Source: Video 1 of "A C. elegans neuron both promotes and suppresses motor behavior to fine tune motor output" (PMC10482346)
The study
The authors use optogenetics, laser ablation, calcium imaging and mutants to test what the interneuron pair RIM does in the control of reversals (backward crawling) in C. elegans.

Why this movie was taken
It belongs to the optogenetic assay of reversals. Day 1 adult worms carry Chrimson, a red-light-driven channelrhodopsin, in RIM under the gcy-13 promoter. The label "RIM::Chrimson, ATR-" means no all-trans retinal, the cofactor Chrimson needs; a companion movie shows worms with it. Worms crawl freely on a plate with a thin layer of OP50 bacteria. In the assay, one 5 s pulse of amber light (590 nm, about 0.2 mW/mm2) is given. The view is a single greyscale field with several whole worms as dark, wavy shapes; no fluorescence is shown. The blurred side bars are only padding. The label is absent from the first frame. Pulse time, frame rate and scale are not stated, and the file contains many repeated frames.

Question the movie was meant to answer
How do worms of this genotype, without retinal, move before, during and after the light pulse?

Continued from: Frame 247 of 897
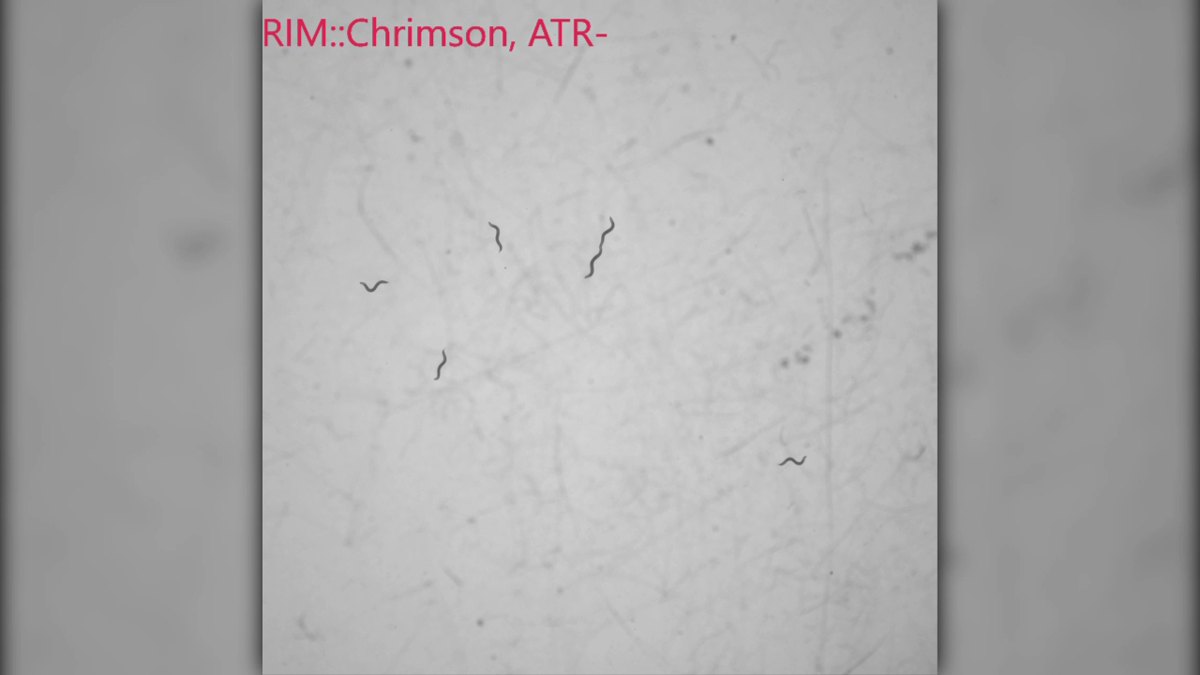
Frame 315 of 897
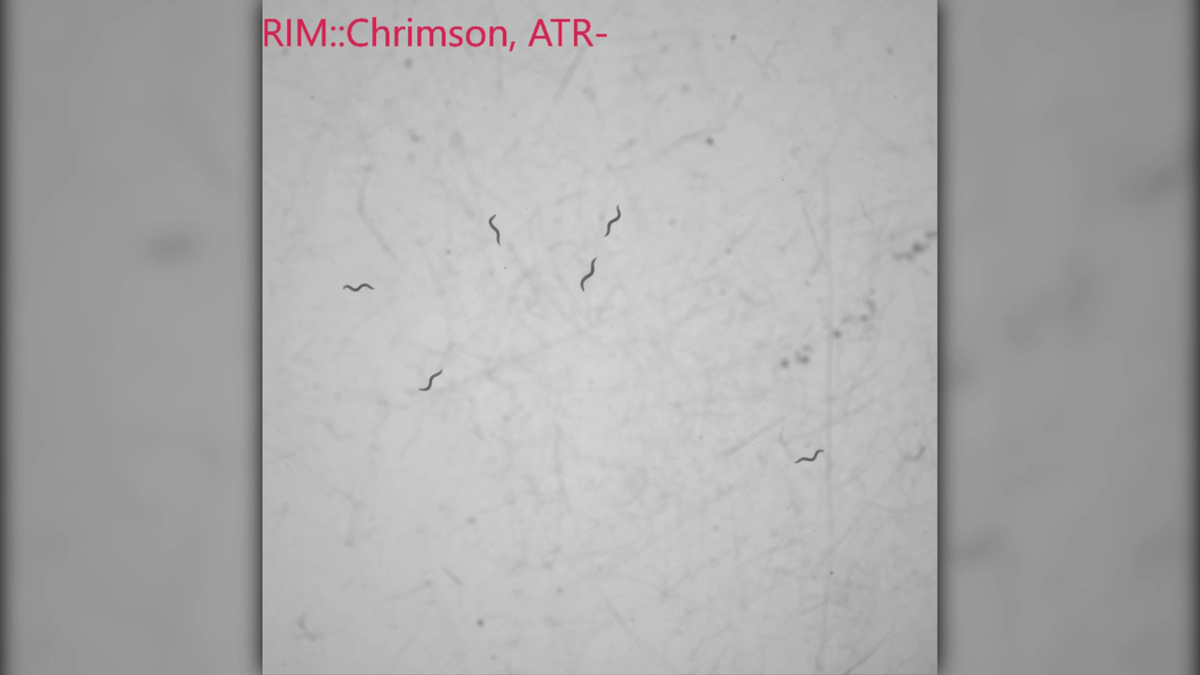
The worms keep running, and none stops, reverses or makes a sharp turn. The outer-edge, isolated and lowest worms each advance about half a body length on their established courses, roughly their earlier pace for this shorter interval. The outer-edge worm's trough-like mid-body bend is replaced by a crest as it advances. Each body region therefore swaps dorsal and ventral contraction as the wave passes along the worm, probably under continued B-type drive. The sixth worm still creeps more slowly along its heading, so its low speed looks like an individual state rather than a new response.

The two worms that passed each other now separate fully, tail from tail, and each keeps moving outward to leave a gap of about 0.7 body lengths. Both have come through a head-on meeting with their forward runs intact. No coordinated switch suggests RIM-driven reversal, but without the pulse time this cannot yet count as failure to respond to light.

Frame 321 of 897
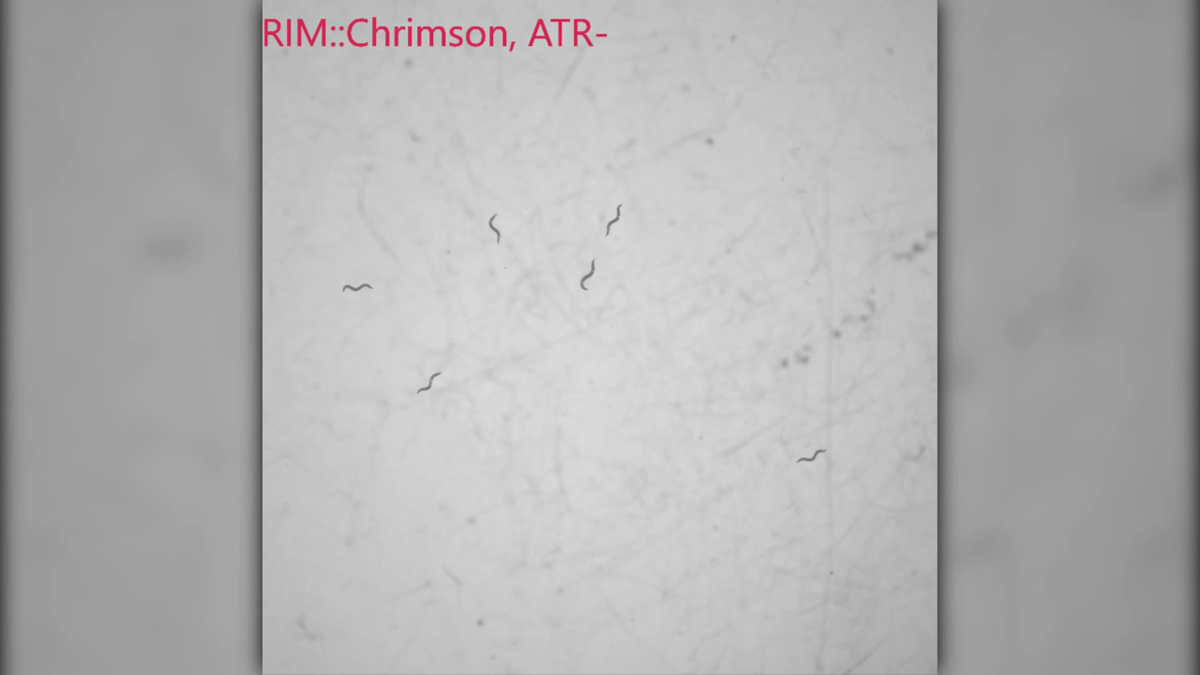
The worms are still crawling on their established headings as the amber pulse probably begins. Late in this interval the whole field brightens and every worm looks paler, as expected if added light reaches the camera, though a change in exposure could do the same. The isolated, lowest and outer-edge worms each advance less than a tenth of a body length, and the two worms that met edge further apart. The lower of these two deepens the bend at its leading end, probably an ordinary head swing made by head motor neurons and neck muscle as it starts the next body wave. The sixth worm barely moves, consistent with its earlier slow creep.

If this is light onset, what came before is the baseline: sustained runs, probably forward. No worm stops or backs up yet, as expected if Chrimson in RIM lacks retinal, but so little time has passed since the brightening that a response in AVA and A-type motor neurons could still be developing.

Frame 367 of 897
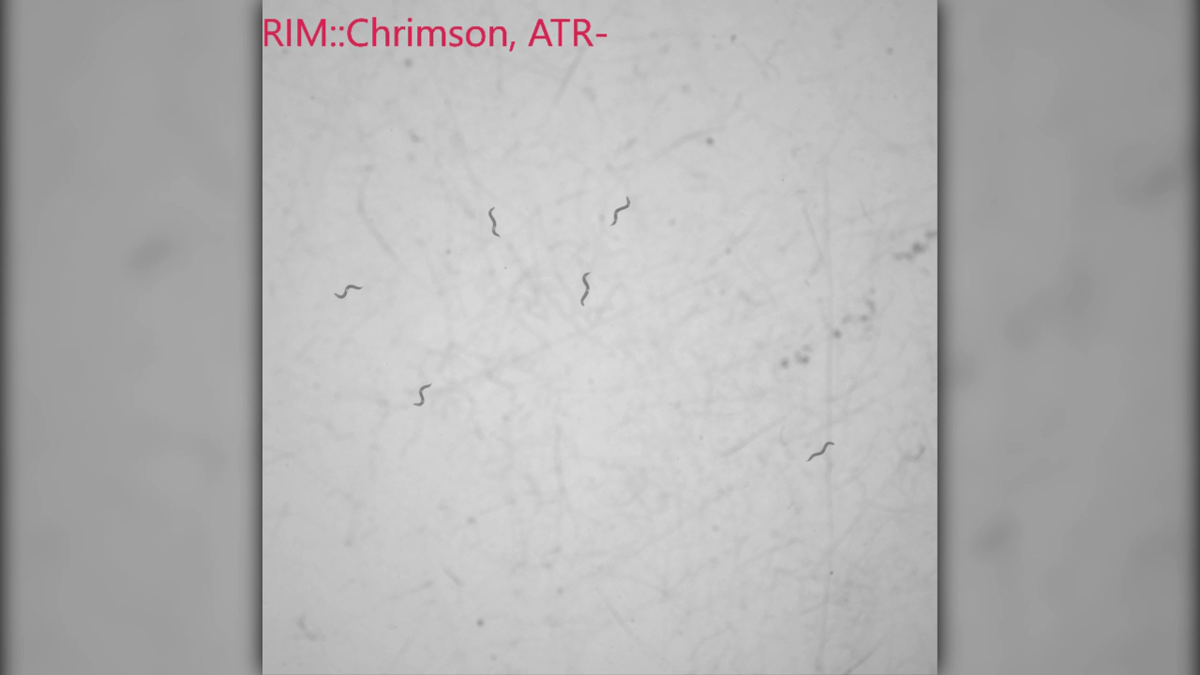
The worms keep running on their established headings while the field stays bright, so this interval probably lies within the light pulse. The isolated, lowest and outer-edge worms and the two that met each advance about a third of a body length, close to their earlier pace, and the sixth still creeps more slowly. None visibly backs up or stops.

The deep bend at the leading end of the lower of the two worms that met passes back into its mid-body as the worm advances, which supports the earlier reading of a head swing seeding the next body wave. The lowest worm's leading end keeps curving away from its old line, as it did before the brightening, so this is probably ordinary steering.

In other work, strong optogenetic drive of reversal neurons often acts within about a second. If the light is on, unchanged headings suggest that Chrimson without retinal barely depolarizes RIM, and that native light sensing does not recruit AVA. RIM activity itself is not measured.

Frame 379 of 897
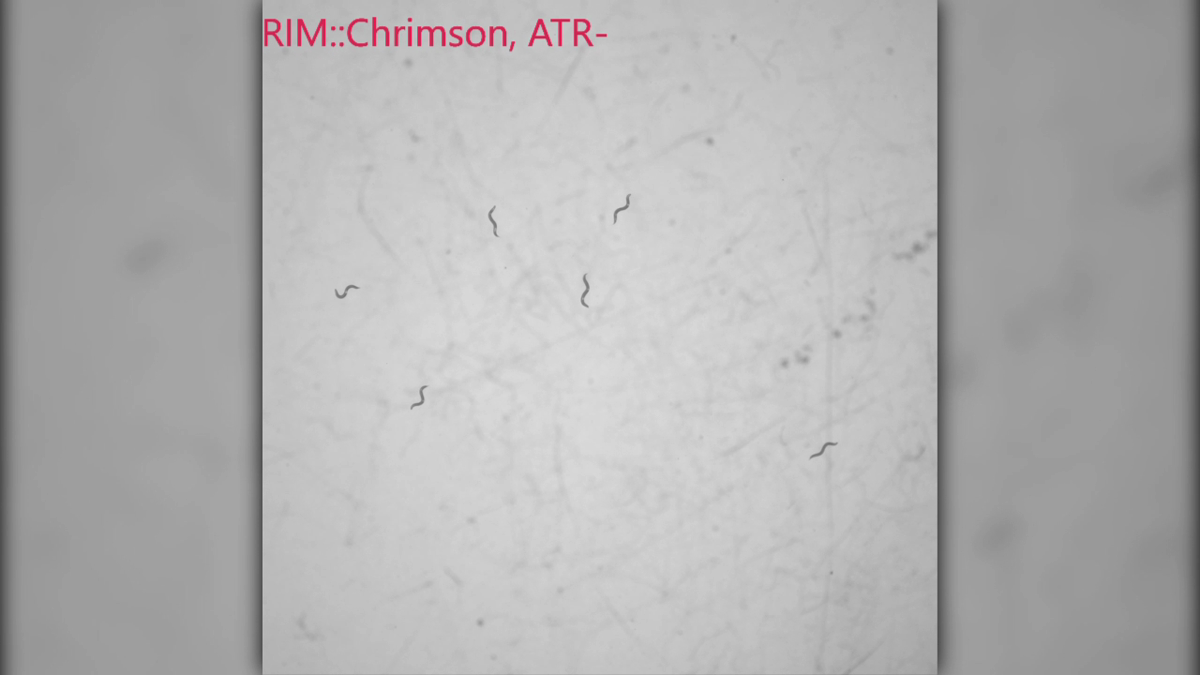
The worms stay in their running state while the field remains bright, probably still within the amber pulse. The isolated worm, the lowest worm and the two that met each slide about a tenth of a body length further along their established headings. The sixth worm creeps by an amount close to the limit of detection, as before.

The outer-edge worm shows the clearest change of posture. Its leading end swings sideways into a deeper bend, while the rest of its body slides on along its track by about a tenth of a body length, the same pace as before. Head motor neurons and neck muscle are probably making an ordinary swing that starts the next body wave. A reversal should instead pull the leading end back and push the trailing end outward, and neither happens; nor does the worm pause.

Unchanged direction in all the clearly moving worms adds modest support for retinal-free Chrimson leaving the reversal circuit unrecruited, but the interval is short and the pulse is inferred from brightness alone.

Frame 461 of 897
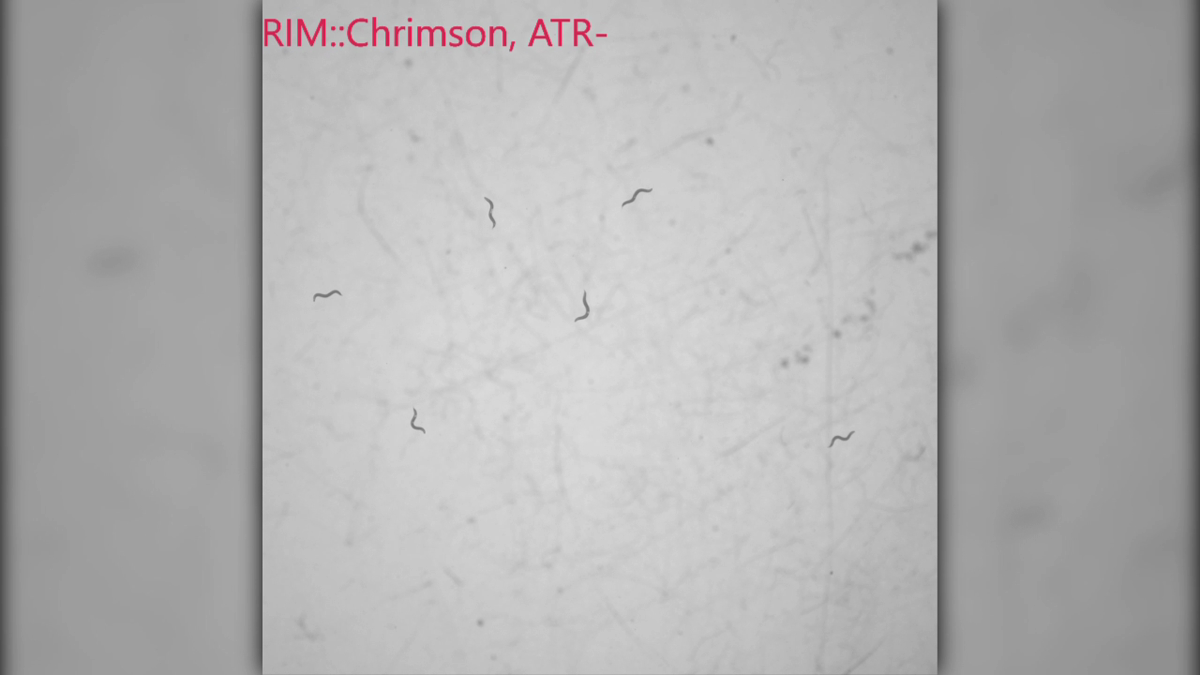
The worms carry on with their running programs through what is probably most of the light pulse, and none stops or backs up. The outer-edge, lowest and isolated worms and the two that met each advance roughly half to three-quarters of a body length, while the sixth still creeps more slowly. The outer-edge worm's deep leading bend travels back along its body as it advances, confirming that the earlier swing seeded a wave.

The lowest worm swings its leading end to the opposite side, and the lower of the two that met hooks its leading end sideways. Both keep gaining ground, so head motor neurons are probably steering or starting new waves rather than yielding to AVA.

The field is still bright at the end, so the pulse is probably still on. Several seconds of light without a single retreat is stronger evidence that amber light without retinal does not evoke reversals, probably because Chrimson leaves RIM largely undriven.

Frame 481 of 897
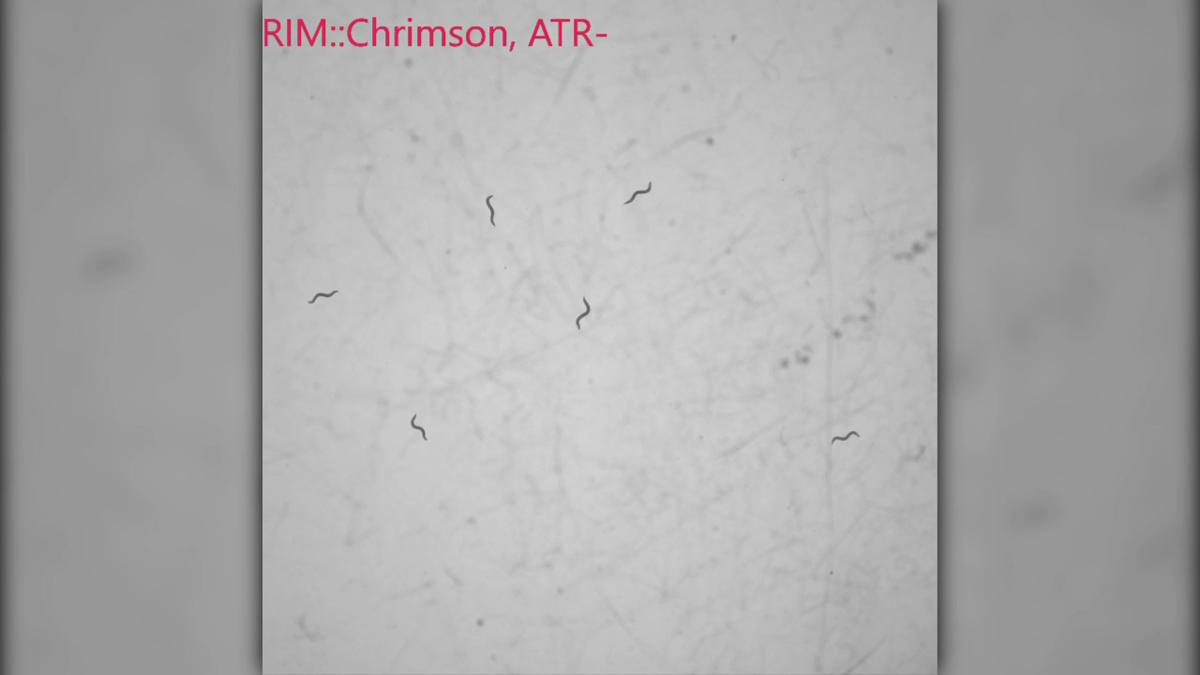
The worms keep crawling through what looks like the end of the light pulse. They stay pale until almost the end of this interval, then the field dims and their contrast returns. The isolated, outer-edge and lowest worms and the two that met each advance roughly a tenth to a fifth of a body length on established headings.

The lower of the two that met brings its hooked leading end back toward its direction of travel while gaining ground, so that hook was a head swing, not the start of a turn. The sixth worm creeps on and swings its leading end to the opposite side, which shows that its head motor circuit is active despite its low speed.

With bright light bracketed at both ends, no worm reversed during it. This fits retinal-free Chrimson leaving RIM largely undriven. A delayed or light-off response remains to be checked.

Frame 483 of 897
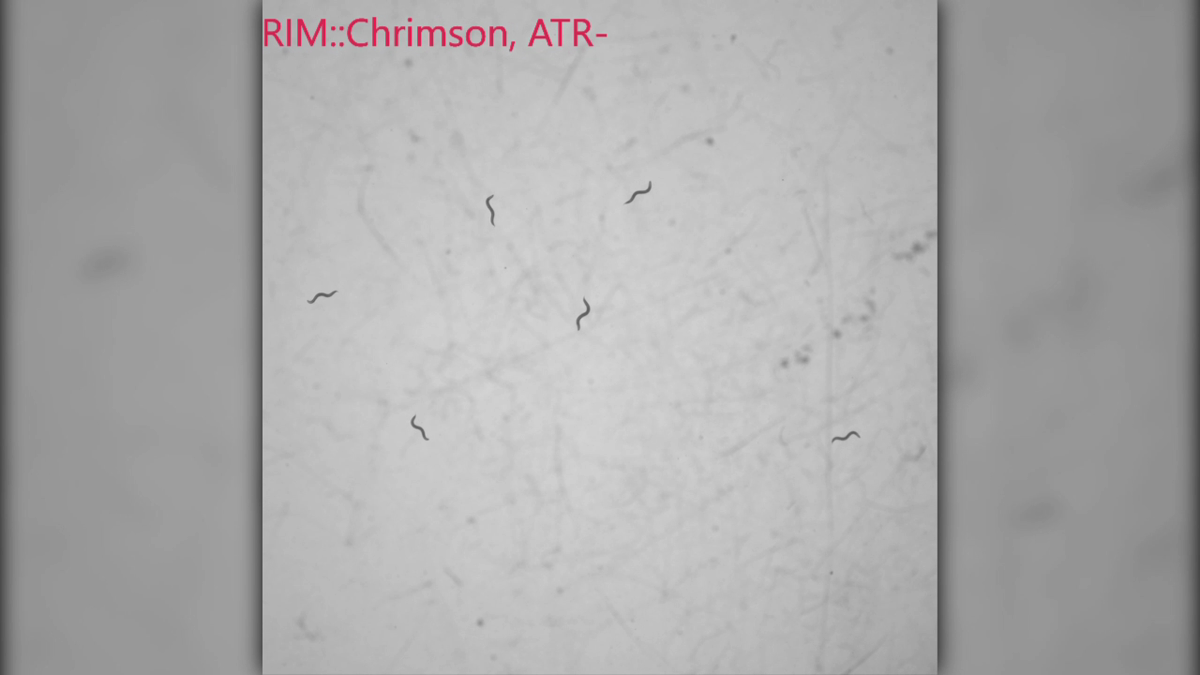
The worms carry on crawling just after the probable end of the pulse, with no switch of motor state. The outer-edge, isolated and lowest worms each slide a few percent of a body length along their established headings. The two that met move by a similarly small amount, near the limit of detection, and still in the outward directions they took after passing. All of them keep nearly the same bends, and the isolated worm's wave shows only a slight change of shape. The sixth worm's displacement is too small to judge.

The plate stays at its dimmer level, which supports the light having gone off. A fast light-off effect, such as release of AVA from inhibition, could appear as backing up, but none is visible. That fits RIM having been barely driven without retinal, and forward drive through AVB and B-type neurons probably persists. The interval is too short to exclude a delayed response.

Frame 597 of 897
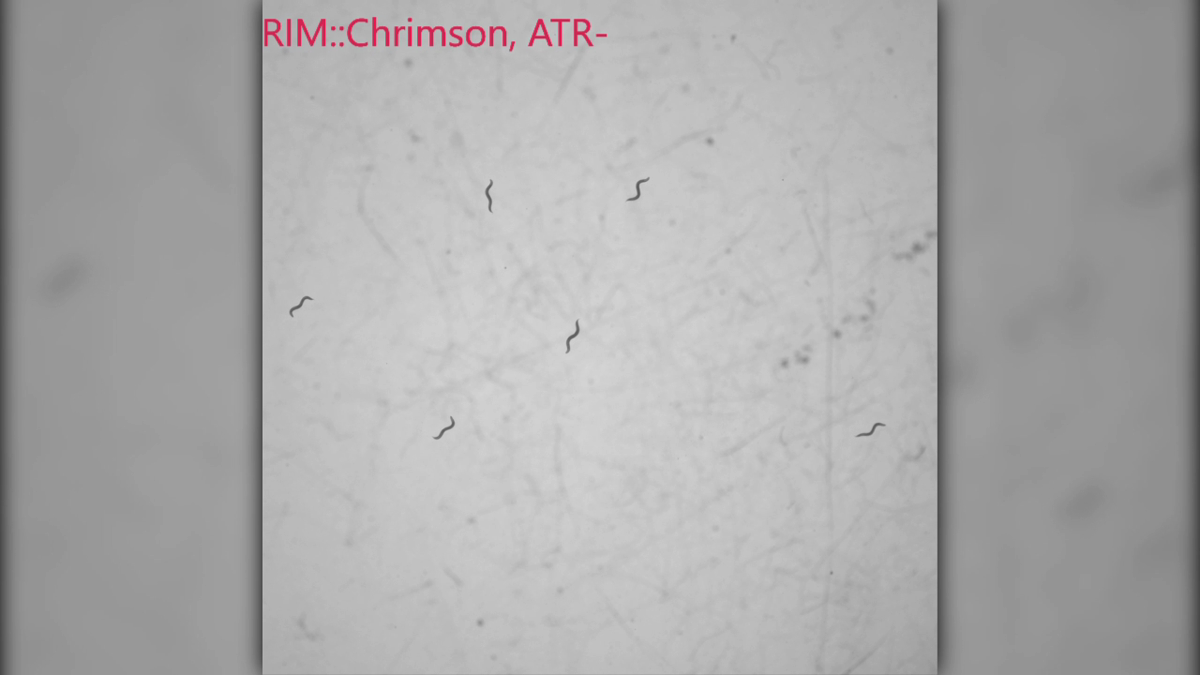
One worm, the upper of the two that met, reverses shortly after the light goes off. About 14 frames after the dimming, roughly half a second if the pulse is 5 s, its leading end is drawn back and its finer trailing end pushes outward. It backs up by about 0.3 body lengths over some 50 to 60 frames, bends its leading end deeply to one side, then crawls forward again on a heading about 20 degrees off the old one. This reversal-turn-forward sequence is the signature of a brief switch to AVA and A-type drive, although no neuron is recorded.

The other five never back up. The isolated, outer-edge and lowest worms and the lower of the two that met each advance roughly three-quarters of a body length, and the sixth creeps on by a bit under half, its usual pace. A single short reversal in one of six is probably spontaneous. Its timing leaves a light-off effect possible in that animal, but a rebound through retinal-free RIM should have affected more worms.

The lowest worm curves its heading through roughly a right angle, passing through a shallow U-shaped posture. It never backs up first or folds head to tail, so biased head and neck bending is probably steering it during forward travel, unlike the reversal-linked omega turn known from other work.

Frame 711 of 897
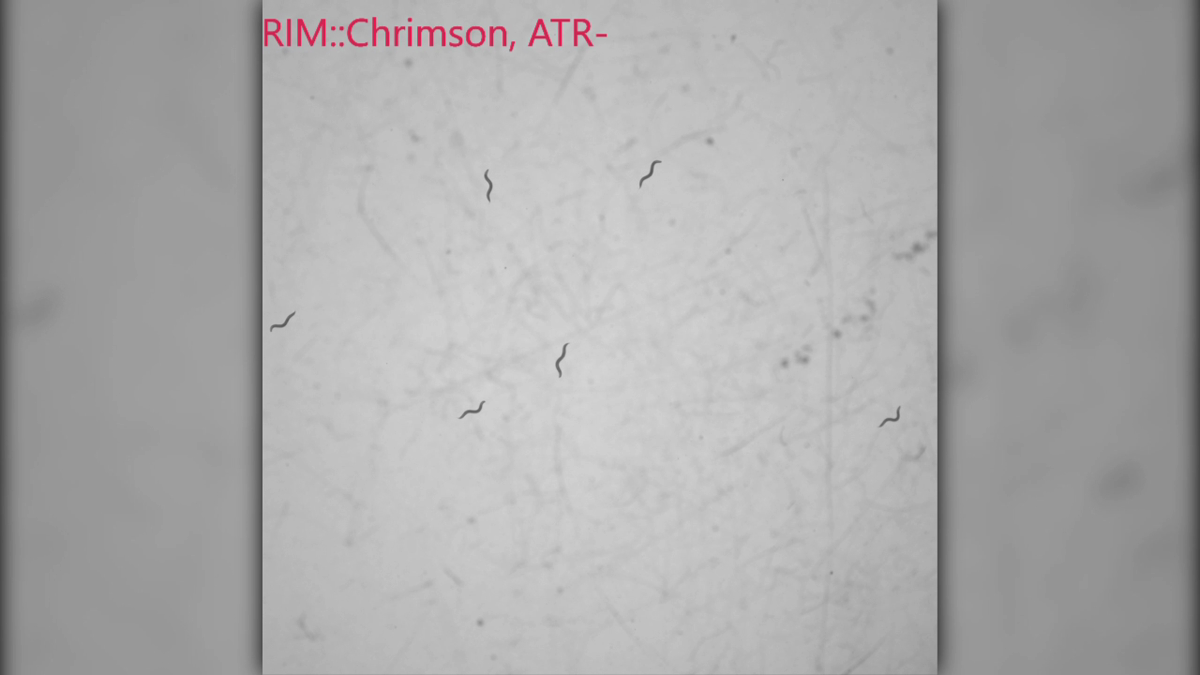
All six worms are crawling forward well after the probable light-off, and none reverses in this interval. The isolated, outer-edge and lowest worms and the worm nearest the middle each advance roughly three-quarters to one body length. The worm that had just reversed runs on steadily along its new heading for more than half a body length, so its switch to backing was brief and left no lasting change of state. The sixth worm, the slower of the two uppermost, gains only about a third while its leading end swings side to side, which is close to its pace throughout.

The lowest worm again bends its leading end to one side, and its body follows onto a flatter heading without first backing up. Head and neck motor neurons are probably biasing the wave during continued AVB and B-type drive, with no need for AVA.

This longer window makes a delayed AVA-driven response less likely and fits RIM being barely driven by Chrimson without retinal.

